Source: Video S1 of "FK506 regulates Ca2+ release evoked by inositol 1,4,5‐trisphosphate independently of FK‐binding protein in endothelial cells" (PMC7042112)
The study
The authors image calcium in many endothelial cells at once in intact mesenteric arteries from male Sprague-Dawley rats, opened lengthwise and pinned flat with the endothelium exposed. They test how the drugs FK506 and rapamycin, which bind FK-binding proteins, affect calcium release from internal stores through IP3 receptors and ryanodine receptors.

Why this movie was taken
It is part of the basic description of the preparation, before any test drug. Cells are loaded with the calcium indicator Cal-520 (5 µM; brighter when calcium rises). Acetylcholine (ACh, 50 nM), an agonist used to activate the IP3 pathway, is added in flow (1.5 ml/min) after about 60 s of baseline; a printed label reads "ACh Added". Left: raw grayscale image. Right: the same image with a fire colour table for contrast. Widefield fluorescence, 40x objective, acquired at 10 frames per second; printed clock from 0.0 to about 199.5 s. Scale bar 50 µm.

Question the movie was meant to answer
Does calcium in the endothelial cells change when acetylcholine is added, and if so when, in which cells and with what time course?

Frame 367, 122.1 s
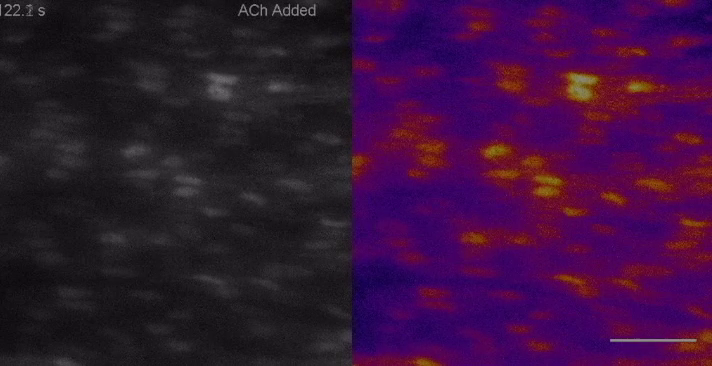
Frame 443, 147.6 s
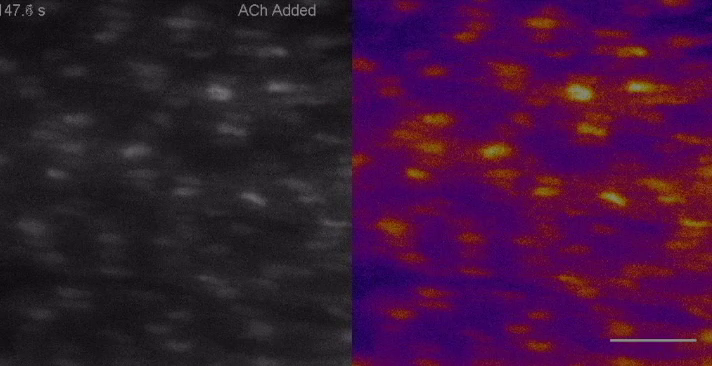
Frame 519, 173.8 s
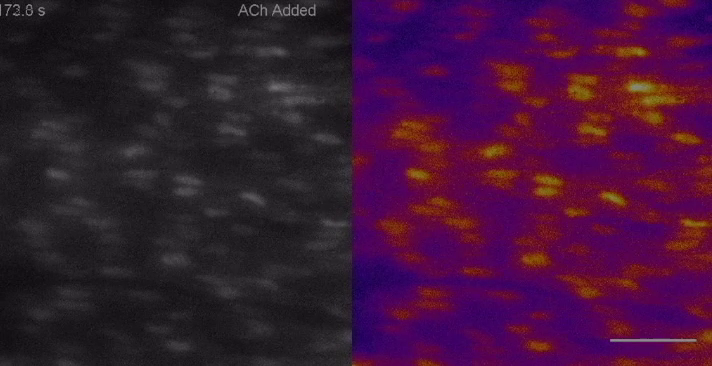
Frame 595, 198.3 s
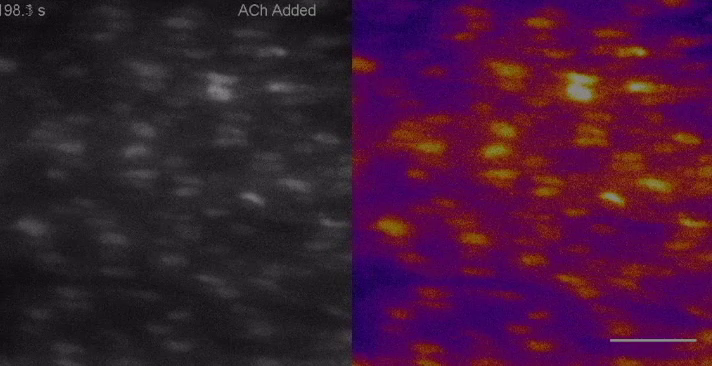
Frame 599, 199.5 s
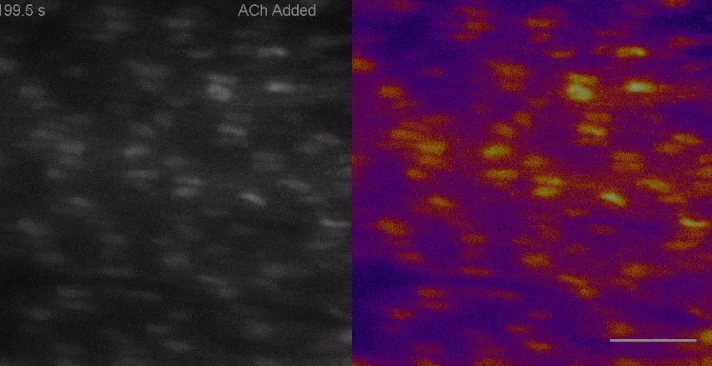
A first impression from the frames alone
The touching pair looks close to 3:2 phase locking for about 60 s, then slips. The notes treat the pair as keeping independent timing. The logged peaks suggest more structure. The lower cell peaks near 102, 108, 115, 122, 128, 135, 141, 148, 156 and 163 s; the upper near 103, 113, 122, 133, 141, 151 and 161 s. They come together about every 20 s (102-103, 122, 141, 161-163 s), with three lower cycles to two upper cycles each time. After about 163 s the pattern breaks: five lower cycles against four upper before both peak at 198 s. Weak gap-junction exchange of calcium or IP3 could cause rational locking without synchrony, so asynchrony would not mean the cells are uncoupled. Against this, two uncoupled cells with periods near 6.7 and 9.8 s would also look like this over only three repeats.

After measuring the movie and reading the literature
Two touching cells only seem rhythm-locked
Two touching artery-lining cells pulse calcium about every 6.9 and 9.5 seconds and their peaks come close about every 20 seconds for a minute, but their relative timing drifts as it would for two independent clocks, so this movie gives no evidence of a 3:2 lock.

The cause cannot be tested here: there is no gap-junction block, longer recording or single-cell stimulation. What can be tested, whether this one touching pair holds a 3:2 rhythm, came out negative.

Acetylcholine makes these endothelial cells release calcium in repeated pulses, each cell at its own pace. The first reader described the pair well. I recovered its peak times to within about a second; the lower cell pulses every 6.9 s and the upper every 9.5 s. From 102 to about 162 s there are nine lower cycles against six upper ones, and peaks come close about every 20 s.

A count is not a lock. In a 3:2 lock, three upper phases minus two lower phases should stay nearly fixed. Here that quantity ranges over a full cycle within the supposed locked minute. Its coherence beats independent trains in 0 of 12 ways of outlining the two cells (early p 0.46-0.88), and in no window length tried (scan-corrected p 0.60-0.96). Most of 36 distant pairs of similar ratio score as high or higher. Drift begins near 130 s rather than as a slip at 163 s, the fourth meeting is 1.3-1.6 s apart, and an unlisted coincidence at 169.8 s breaks the 20 s rhythm. Neither cell's next interval detectably depends on when the other fired (p=0.71, 0.28).

The visual pattern arises by accident in 7.9% of independent trains and in 5 of 43 distant real pairs: uncommon, not rare. In the only other testable movie, 0 of 3 neighbouring pairs show 3:2, though IP3, not acetylcholine, was the stimulus.

The limits are real. The measure finds clean synthetic locks, but 1 s of timing jitter would hide one. Simulated coupling of 0.2 rad/s would nearly always show; 0.1 would be missed in 21% of runs and 0.05 in about half. So effective independence is an inference for this pair, and weak coupling stays open. Two neighbouring pairs of near-equal period keep 1:1 timing slightly better than most distant pairs, too few to claim.

The best reading is two different natural periods that beat at 20 s. The source paper plots peaks per cell but no panel in its nine figures relates the timing of two cells. The nearest opened paper, PMC4836367, already describes asynchronous calcium changes and adjacent cells whose order reverses, and asks whether that is coupling or coincidence. Only this pair's negative 3:2 test is added.

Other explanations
1. Noisy 3:2 locking through gap junctions, then a slip. For: counts are 3:2 for about 60 s; peaks coincide at 121.8 and 141.5 s. Against: 0 of 12 region combinations, scan-corrected p 0.60-0.96, drift from about 130 s, no phase response. Jitter near 1 s could hide it. 6%.
2. Another lock. For: ratio 1.39 is near 7:5 and 4:3. Against: Hilbert R for 4:3 is 0.34 early and 0.22 full; for 7:5 0.12 and 0.06. The peak-based 4:3 best-window value is 0.55, within the range of pairs near that ratio (95th percentile 0.57); no surrogate test was run for these ratios. 3%.
3. Optical bleed-through creating coincidences. For: widefield; small bumps in the upper trace when the lower peaks (about 5%, by eye). Against: subtracting 6% of the lower trace leaves the upper peaks nearly unchanged. 3%.
4. Shared drive (flow, ACh mixing, motion). Against: regular cells across the field have mean intervals from about 6.1 to 11.5 s; drift 0.1 px or less. 3%.

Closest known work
PMC4836367 (opened) is nearest: same group, ACh-evoked calcium in intact pressurised arteries. After the first wave, calcium changes did not entrain or synchronise. Its Fig 7A-C follows two adjacent, apparently linked cells whose relative timing changes and whose order reverses, and it raises independent, coincident activation as the alternative. Same: adjacent cells, shifting lag, same ambiguity. Left as new here: only an explicit 3:2 test with surrogates on one pair, with a negative result.
PMC9170162 (opened by keyword): correlation-based functional networks between endothelial cells; no n:m locking in the passages seen.
PMC9328419 (opened by keyword; abstract; passages): carbenoxolone and 18-beta-glycyrrhetinic acid inhibit IP3-mediated calcium signalling here, which would confound a blocker test with those drugs.
Not opened, abstract openings only: PMC5226819 (model of gap-junction effects on neighbours' calcium signals); PMC5199196 (n:m coupling can be spurious and depends on epoch length, brain recordings).

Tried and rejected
Peak, half-rise and Hilbert phase, 12 region combinations and a scan of window lengths all fail to show a 3:2 lock. 1:1, 4:3 and 7:5 by Hilbert phase are low too. NMF unmixing split the cells into non-unique intracellular components and was not used for timing. Interval shuffles fix both end points, which pulls their coherence up, so bootstrap trains were added. Two neighbouring pairs of near-equal period (13 with 7; 26 with 6) have 1:1 R 0.86 and 0.85, but there are only two, light spread is possible, and one distant pair reaches 0.88: a lead, not a finding. My earlier draft called three neighbouring pairs additional controls; one of them is the focal pair, so only two are. The first script for the region test failed on a print error and was rerun.

